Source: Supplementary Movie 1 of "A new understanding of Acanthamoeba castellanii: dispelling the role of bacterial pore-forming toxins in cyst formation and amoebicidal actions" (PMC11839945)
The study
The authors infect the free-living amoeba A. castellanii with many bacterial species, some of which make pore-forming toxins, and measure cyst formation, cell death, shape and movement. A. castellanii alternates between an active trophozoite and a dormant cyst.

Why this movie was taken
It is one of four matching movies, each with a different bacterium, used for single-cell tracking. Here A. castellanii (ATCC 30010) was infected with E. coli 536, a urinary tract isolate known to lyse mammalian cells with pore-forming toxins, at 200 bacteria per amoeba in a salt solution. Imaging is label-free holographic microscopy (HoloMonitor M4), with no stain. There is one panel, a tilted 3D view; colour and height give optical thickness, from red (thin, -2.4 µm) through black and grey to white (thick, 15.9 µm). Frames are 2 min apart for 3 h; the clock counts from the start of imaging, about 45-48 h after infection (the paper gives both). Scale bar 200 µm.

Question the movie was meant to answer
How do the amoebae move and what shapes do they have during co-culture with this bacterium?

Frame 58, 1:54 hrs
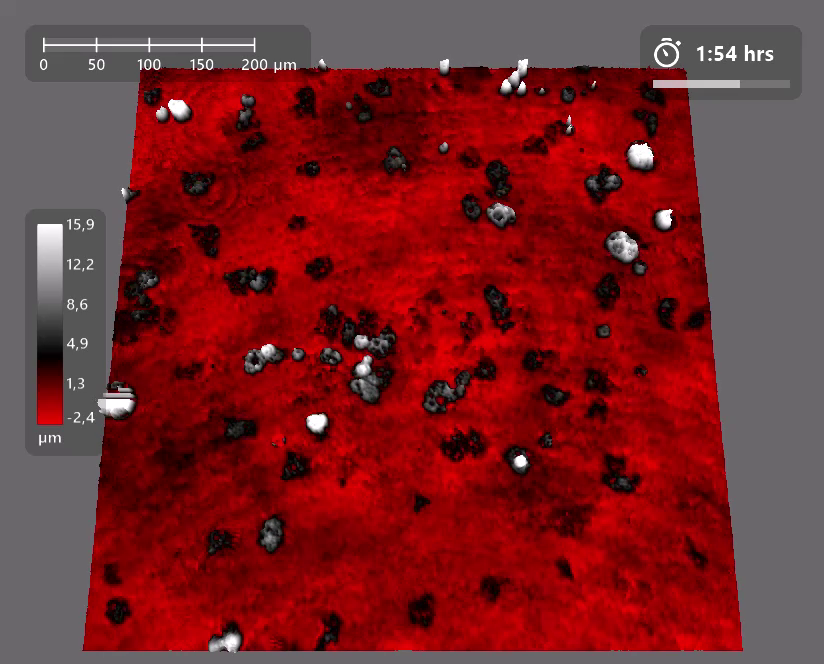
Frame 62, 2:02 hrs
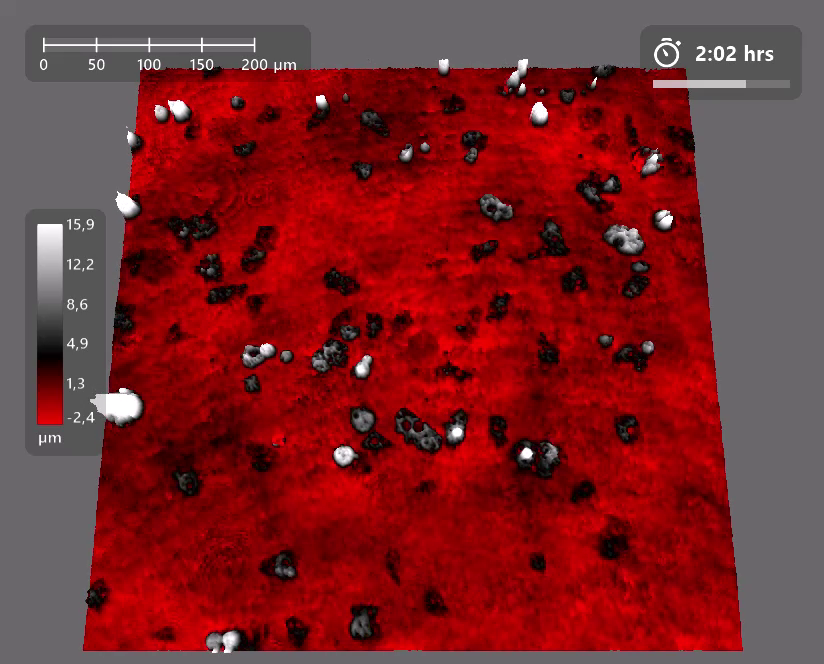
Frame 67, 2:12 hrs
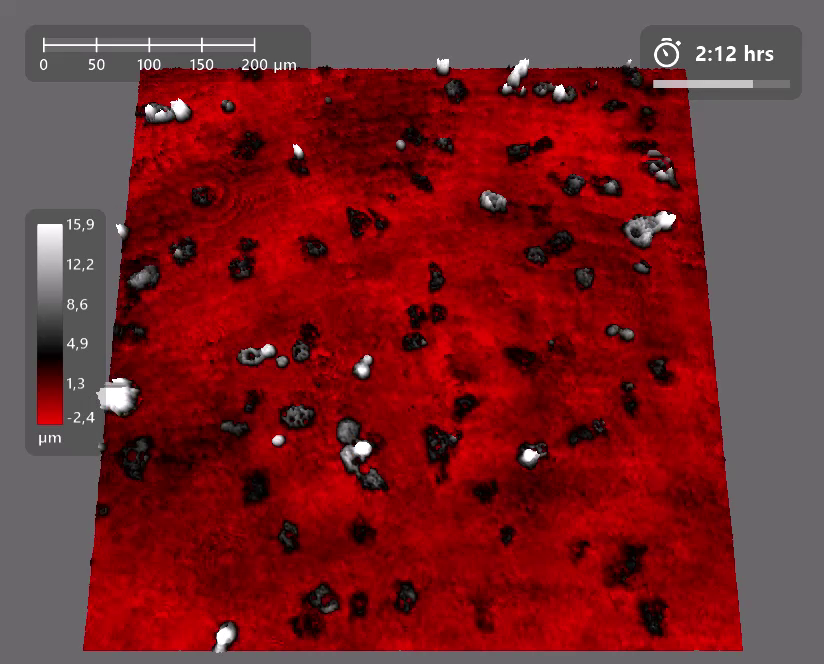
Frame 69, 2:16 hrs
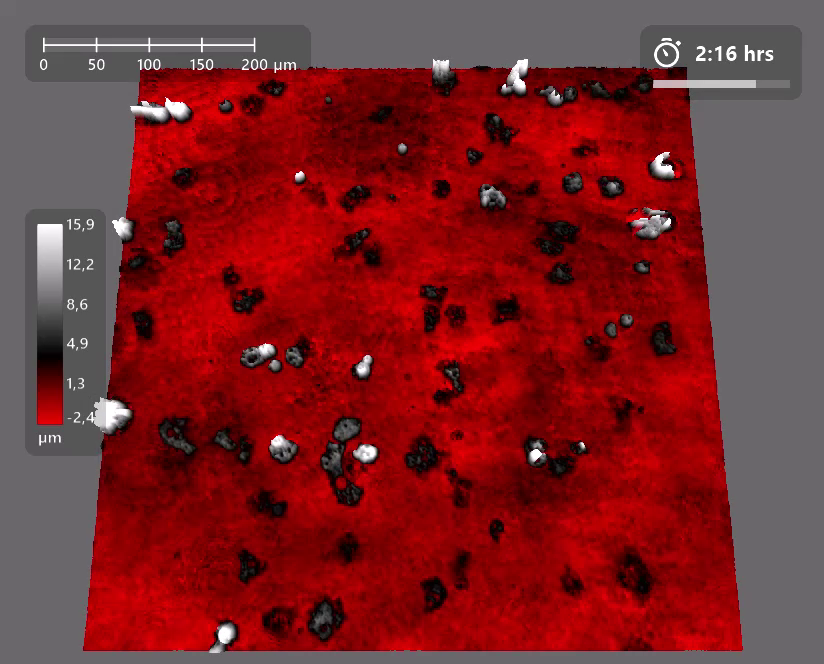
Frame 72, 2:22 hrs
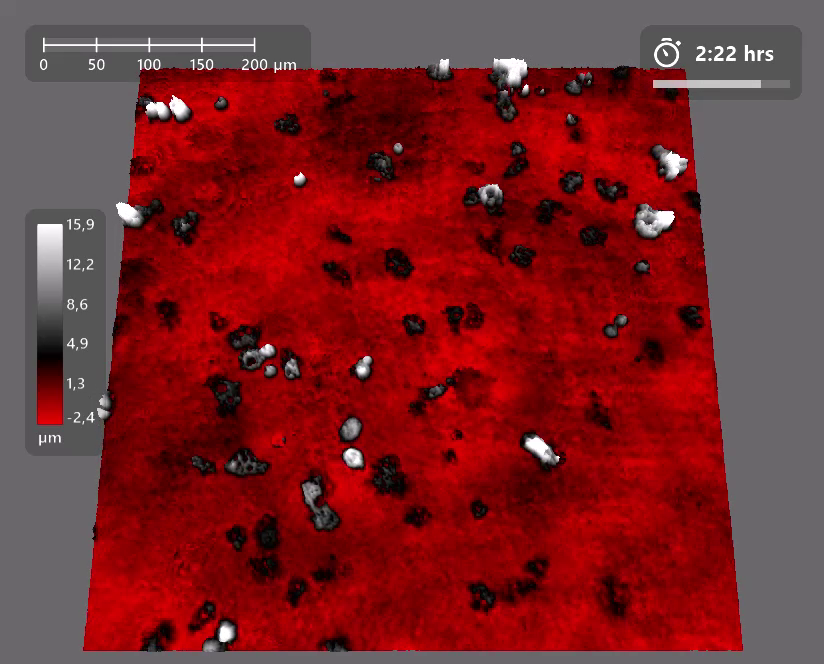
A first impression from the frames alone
One crawling trophozoite followed into a stationary, circular, thick form in about 50 min. Seen: the cell detaches from the pair, shows a smooth outline with one pit (1:58-2:02), loses the pit as it elongates (2:08), then becomes oval, nearly circular (2:24-2:28) and steadily thicker. By 2:44-2:52 it reads as tall as the older compact body beside it, and it stays compact to 3:00. Established: Acanthamoeba rounds up before building a cyst wall, but also rounds reversibly or when injured. Inference: this may be a real-time start of encystment or a toxin response beside E. coli 536. The order (pit lost, texture smoothed, outline circular, height gained) is more useful than an endpoint count. The height rise is gradual, unlike the two-minute phase jumps elsewhere.

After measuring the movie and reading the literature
One crawling amoeba rounds up and thickens
One amoeba stops beside other cells, becomes a smooth circular disc and thickens into a bright ball within about 50 minutes, but nothing in the movie tests whether it is building a cyst, rounding temporarily or unwell.

What would decide the meaning is missing: there is no wall stain, viability dye, longer recording, uninfected control or toxin-deficient strain. What follows is one cell of one followed.

The event itself is real. The amoeba leaves a pair of bright bodies near frame 58, settles just below them and can be followed to frame 91. The feared mix-up at 2:38-2:46 does not occur: this cell stays put while its older bright companion moves.

The thickening has two stages. Between frames 66-71 and 74-77 the area falls by about 20-25% and the mean thickness rises by about 40%, giving a nearly circular disc. Optical volume reads about 15% higher, so most, not all, of this is the same material drawn into a smaller footprint. Part is abrupt: the centre gains over 2 µm between frames 71 and 72. The second rise, in frames 78-84, happens while trophozoites touch the cell, and it reaches the display ceiling, so mass gain or loss cannot be judged. The cell is still bright when alone at 90-91. Two stationary bright bodies did not brighten, so this is not a display drift.

I infer rounding of a trophozoite with no evidence of commitment. The main support is that a bright compact body need not be an immobile cyst: the companion is isolated and bright in 22 sampled frames while being displaced by about 100 px. Whether it crawls or is pushed was not separated. At most 2 of 7 bright bodies in this movie moved in this way.

Several results go against a confident reading. The cell never respreads in its last 34 minutes. My best reverse case, in the B. thuringiensis movie, flattens and becomes irregular, but its optical volume also drops by about a quarter and its earlier identity is uncertain, so reversibility is not firmly shown. The source paper's Fig. 1 shows a baseline of cysts even with E. coli 536, so an occasional encysting cell would be ordinary. Injury is less favoured, because volume does not fall, but is untested. Division is unlikely.

The paper reports smaller, thicker cells only as a population effect of V. anguillarum and R. eutropha, and its tracking figure plots distance. Rounding before encystment or division is established; PMC7374626 is the nearest paper opened. I found no phase-imaging time course of a single Acanthamoeba rounding in eight searches (35 list seven result sets), but one unstained cell adds little to known behaviour.

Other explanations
1. Early encystment (precyst), about 25%. For: stops, smooths, rounds, stays compact for 34 min; the paper's Fig. 1C-E shows a baseline of roughly 13-20% calcofluor-positive cysts with E. coli 536 (read by eye), so single encysting cells are expected. Against: no wall seen or stained; E. coli 536 is classed as not cyst-inducing.
2. Injury, toxin response or death, about 10%. For: movement and texture are lost. Against: optical volume does not fall; Trypan Blue positives with E. coli 536 are low (Fig. 2D). Neither settles one cell.
3. Mitotic rounding, under 5%. Rounding and division fit within a 28-min time-lapse in PMC7374626; no division in 34 min here.
4. Overlap or phase artefact for the whole effect, about 5%. Against: the first rise is in frames 72-77, mostly isolated, with stable controls. For: the step at 71-72 is abrupt, 78-84 overlap neighbours, and a nearby bead shows phase errors, so part of the second rise may be artefact.
5. Identity swap: rejected by eye.

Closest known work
Nearest, opened by passage: PMC7374626. It describes A. castellanii encystation as pseudopod retraction, detachment, dehydration and wall synthesis, with detachment before the irreversible point, and rounding before mitosis in time-lapse. Same rounding; differs in having no phase imaging and no bacteria. Left as new: only one cell's phase-thickness time course.
PMC11839945 (source; passages and figures opened): same variables, population endpoints.
PMC6418277 (passages): recounts the precyst stage and cyst diameters of 11.9-22.6 µm; no live kinetics in what was read.
PMC12626805 (passages): 72-h time-lapse with and without E. coli, separate calcofluor counts; no single-cell rounding in what was read.
PMC9806144 (abstract-level passages): aggregation before encystment, includes ATCC 30010.
PMC12298998 (one passage): Acanthamoeba T5 on Vero cells; rounded cells there are the Vero cells.
PMC6468687 (search abstract only): holographic time-lapse of toxin-treated cell lines.

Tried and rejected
First segmentation filled the whole plate (discarded). A loose search gave rises and falls in every movie, mostly track switches or overlaps in montages. A first track of the older bright body locked onto a static bead; a second ended at frame 55; hand-marked positions then covered 54-91, where some touching frames measured the wrong object (minimum centre 6.7 µm), so only isolated frames are used. Moving bright tracks were counted in all movies (3/8, 3/11, 6/23, 6/13), but only the main-movie companion was checked by eye and the others may include switches. The Movie 4 body was remeasured: its volume falls, which weakens it as proof of healthy respreading. Dry mass, true area and true height cannot be recovered from a clipped, tilted, lit rendering.

